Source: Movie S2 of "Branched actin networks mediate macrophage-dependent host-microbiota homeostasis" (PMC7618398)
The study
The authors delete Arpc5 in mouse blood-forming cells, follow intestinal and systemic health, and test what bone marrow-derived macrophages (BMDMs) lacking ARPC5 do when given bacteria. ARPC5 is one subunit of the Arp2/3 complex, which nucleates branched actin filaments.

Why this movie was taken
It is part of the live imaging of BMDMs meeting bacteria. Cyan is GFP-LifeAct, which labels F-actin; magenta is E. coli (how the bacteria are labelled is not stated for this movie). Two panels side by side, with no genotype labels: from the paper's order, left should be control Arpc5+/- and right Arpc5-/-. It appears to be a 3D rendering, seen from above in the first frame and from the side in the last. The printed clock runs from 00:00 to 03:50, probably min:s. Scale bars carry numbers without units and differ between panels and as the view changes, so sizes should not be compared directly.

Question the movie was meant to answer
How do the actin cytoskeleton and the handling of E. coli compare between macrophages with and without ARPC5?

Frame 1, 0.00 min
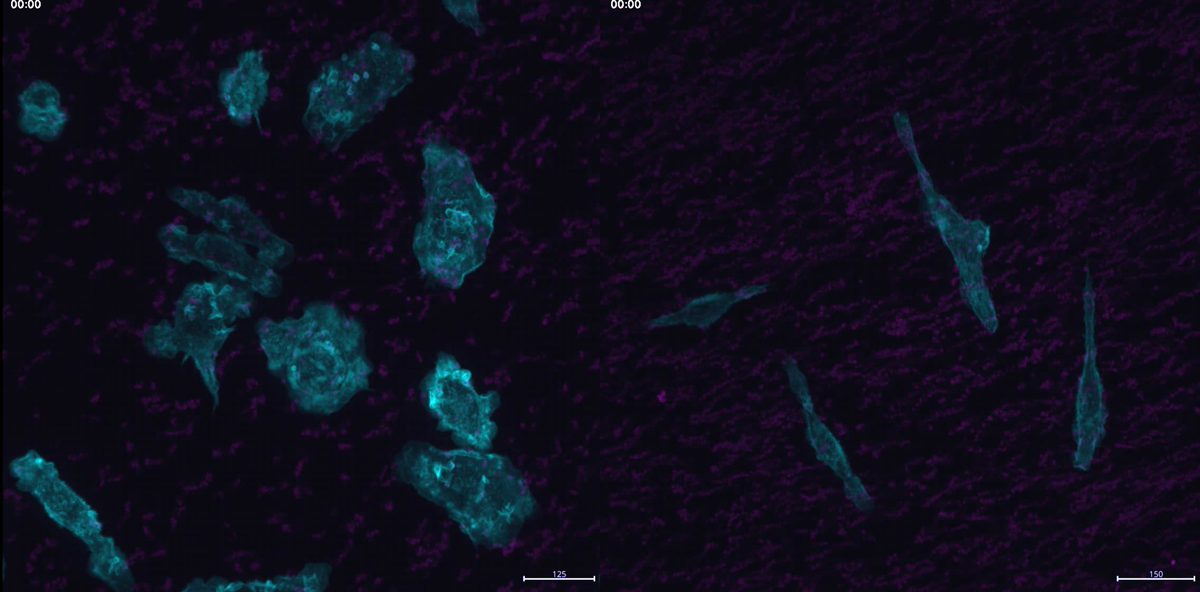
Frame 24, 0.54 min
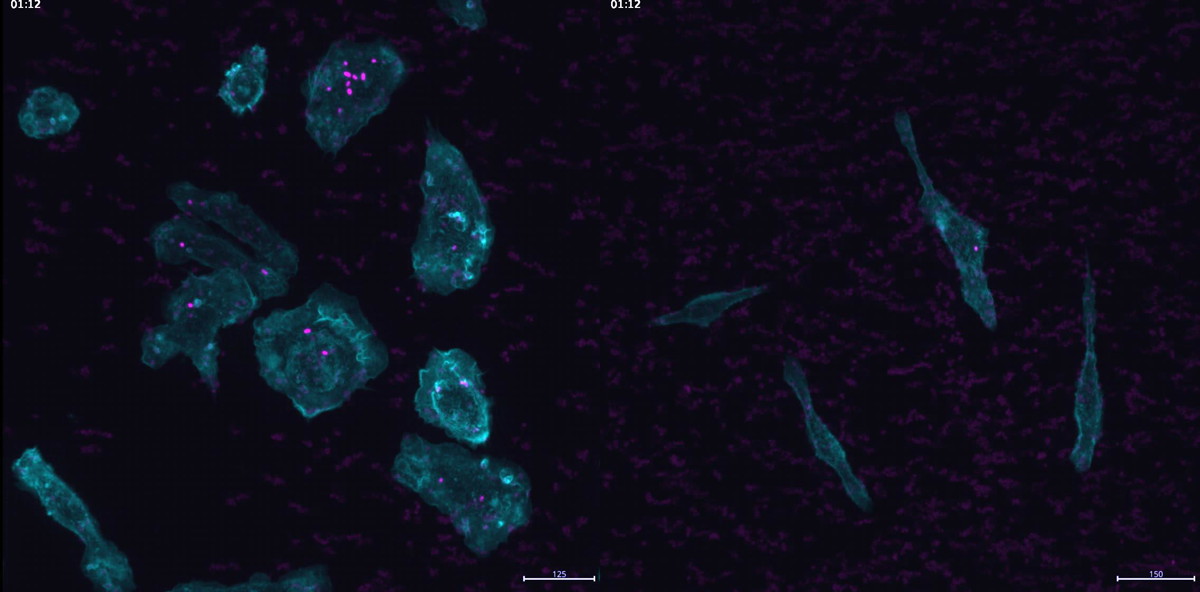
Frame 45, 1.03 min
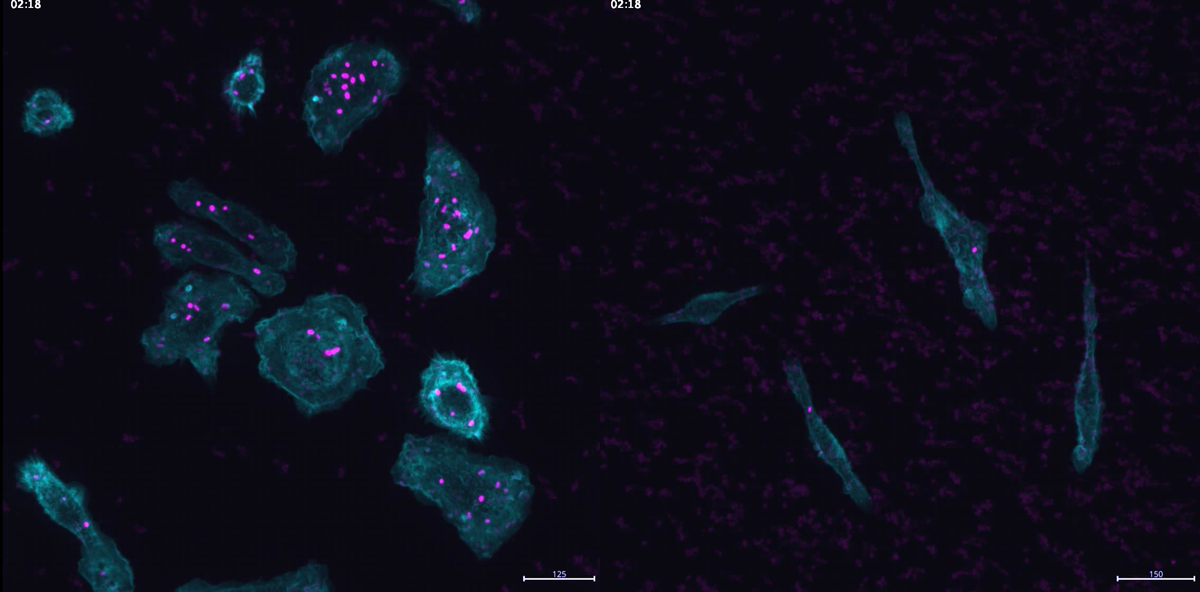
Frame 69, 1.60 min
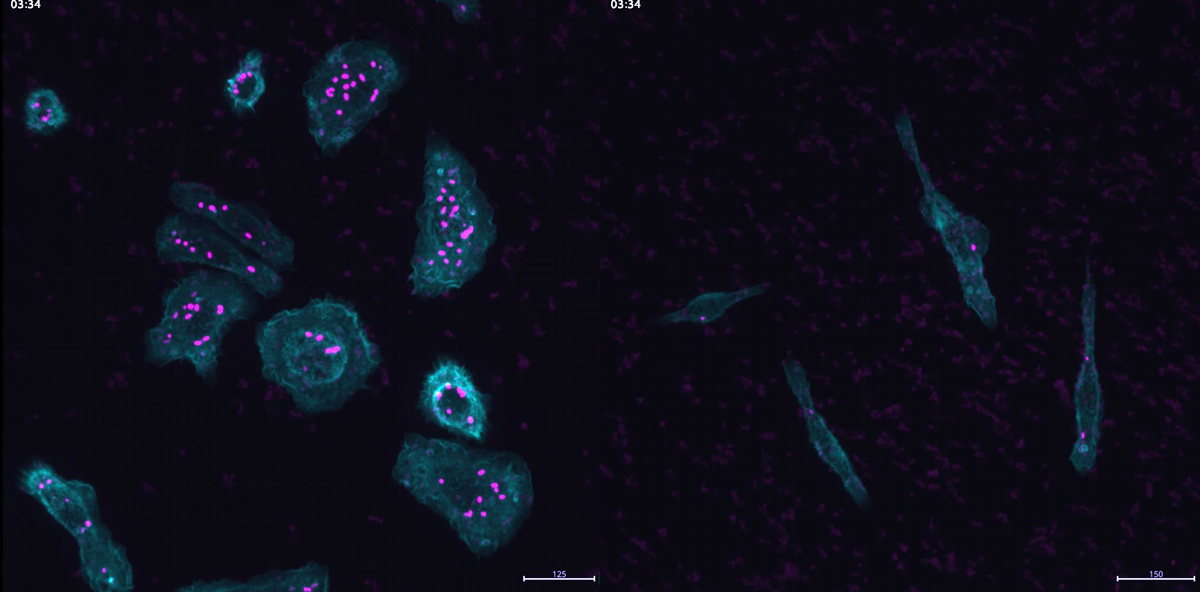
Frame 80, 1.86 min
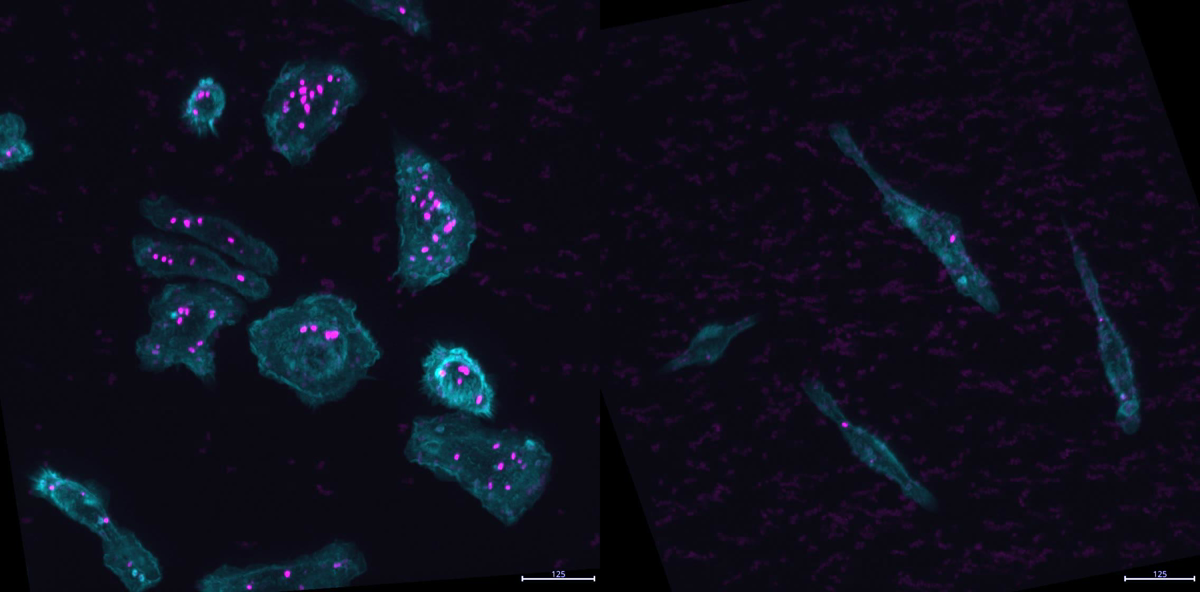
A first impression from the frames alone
E. coli brighten in place over tens of seconds, after local F-actin has passed its peak. Seen: bacteria outside stay dim, while those on control cells become much brighter at fixed positions over about 40 s. The earlier measurement over 68 control sites places the LifeAct peak about 50 s before brightening. At the tall cell's flank, bright F-actin at about 00:56 to 01:12 precedes bright bacteria by 01:25 to 01:40. Known: pH-sensitive labels brighten in acidifying phagosomes, and actin normally leaves before maturation. Inference: the label probably reports an early phagosome change, so the movie may show both cup closure and the start of acidification for many single bacteria. How these bacteria were labelled is not stated, so immobilisation, membrane concentration or dye unquenching remain possible.

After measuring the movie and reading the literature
Eaten bacteria light up after actin fades
On control macrophages in this movie, 64 bacteria stayed dim and nearly still and then became several times brighter, on average about half a minute to a minute after local actin peaked, probably because the compartment around them turned acidic, though the dye was not named and acidity was not tested.

Macrophages wrap a bacterium in an actin cup, seal it, strip the actin and then acidify the compartment. The first reader proposed that this movie shows the later steps for many bacteria. The brightening is there; the actin lead holds on average; the pH cause is likely but untested, because the dye is not named in the text available and no pH control can be run on the files.

The top view has 24 real time points, about 9.4 s apart. Of 70 rising control bacteria, 64 on 10 cells or clusters had a usable dim phase. They sit dim and nearly still for a median 103 s, then rise on similar curves: 10-50% in 26 s, 10-90% in 66 s, five- to eight-fold in uncalibrated display units. Outside bacteria dim slightly meanwhile, and among unique stationary outside spots 0 of 25 and 1 of 89 reach the threshold, the exception barely. Gain, blur and immobilisation therefore do not explain the rise.

Mean LifeAct around the sites peaks 47 s before threshold, perhaps 30-40 s before the rise begins, at 11-17% above the cell mean. This exceeds random sites in the same cells and survives leaving out any cell. Single sites are much less clear: actin is higher before than after at 43 of 64 with back-tracking and 38 of 64 at fixed position, against 21-37 by chance, and 2 of 10 cells go the other way. The best examples show an actin ring around a dim bacterium that later brightens.

Movie S1, with genotypes printed, shows the same order in one control bacterium, while one at the Arpc5-/- cell tip stays steady; defocus and saturation limit this case. Four presumed Arpc5-/- bacteria in S2 also brighten with a similar time course and, like controls, a modest actin fall (4 of 4), so no genotype difference at this step is claimed.

A pH-sensitive dye is the simplest account: the paper uses pHrodo E. coli in Fig. 4C, and that signal in BMDMs needs the proton pump. Visible bacteria outside are a point against, and other phagosome chemistry remains possible.

Fig. 4D and 4E print frames of this without describing or timing it. Actin loss before pump arrival is known in Dictyostelium, on a similar time scale. What remains new is a modest timing estimate in BMDMs from one movie. The practical point is that magenta brightness here may score maturation as well as uptake.

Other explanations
Dye unquenching by bacterial damage, oxidative or other phagosome chemistry (about 12%): not excluded; the 26 s half-rise makes digestion less likely, but this is inference.

Movement into focus or out from under actin (about 6%): against, S2 is a 3D rendering with a monotonic median rise and no dip, and inside spots end several times brighter than outside bacteria. For, in S1 the bacterium blurs and its red falls about threefold at 85-100 s before recovering, so focus contributes there.

Immobilisation or less motion blur (about 3%): against, spots are dim and nearly still for a median 103 s; 0 of 25 and 1 of 89 stationary outside spots reach red 70.

Several bacteria merging at one site (about 2%): seen at some sites (a check montage), not the general case.

Gain, bleaching or green crosstalk (about 2%): against, outside red falls while inside red rises; crosstalk is small and LifeAct is falling during the rise.

Separately, chance actin peaks: rejected for the average, not rejected for most individual sites.

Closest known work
Nearest: PMC2796722 (opened). Dictyostelium taking up yeast with an actin probe and V-ATPase-GFP: the actin coat is gone by 37 s, V-ATPase vesicles increase by 97 s, transfer is evident by 144 s. Same order and similar time scale; differs in cell, prey and readout (pump delivery, not prey brightening).

PMC5012892 (opened): pHrodo E. coli in BMDMs, signal blocked by bafilomycin and reduced by cytochalasin D. Same cell and prey; imaged every 10 min, no actin.

PMC7744523 (opened): HL60 macrophage-like cells; F-actin leaves phagosomes before LysoTracker signal. Same order; slower, Candida or zymosan.

PMC6002608 (opened): pHrodo plus a pH-insensitive dye separates early from acidified cargo. The control missing here; no actin timing.

PMC10456865, PMC6861186, PMC2699028, PMC8126920: seen only as search entries, not opened.

Left as new: a delay of about 30-50 s between mean local actin peak and label brightening for E. coli in control BMDMs, from one movie. Absence from print rests on nine searches of open papers.

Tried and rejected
Actin lead as a rule for each bacterium: rejected (43 or 38 of 64 against 29, range 21-37, by chance). Rank correlation of actin time with brightening (0.68, n = 30): not used, partly forced by the search window. Time-shuffled and random-site nulls do not remove the mean peak; leaving out any one cell does not either.

No actin lead in presumed Arpc5-/- cells: withdrawn, 4 of 4 show pre above post.

S1 dip as an early pH or oxidative event: no dip in S2; likely defocus.

Dim persistent spots on Arpc5-/- cells as a bound-but-not-acidified control: weak, 85 of 384 random starts persist too. Never-bright spots on control cells as a matched control (116 of 516 repeated starts with pre above post): not relied on, because the spots repeat, have no matched onset, and appear to include places not yet covered by the cell.

A check failed for memory and was rerun as; the fixed-window readings in a check often caught the arrow, so S1 numbers come from the tracking in a check.

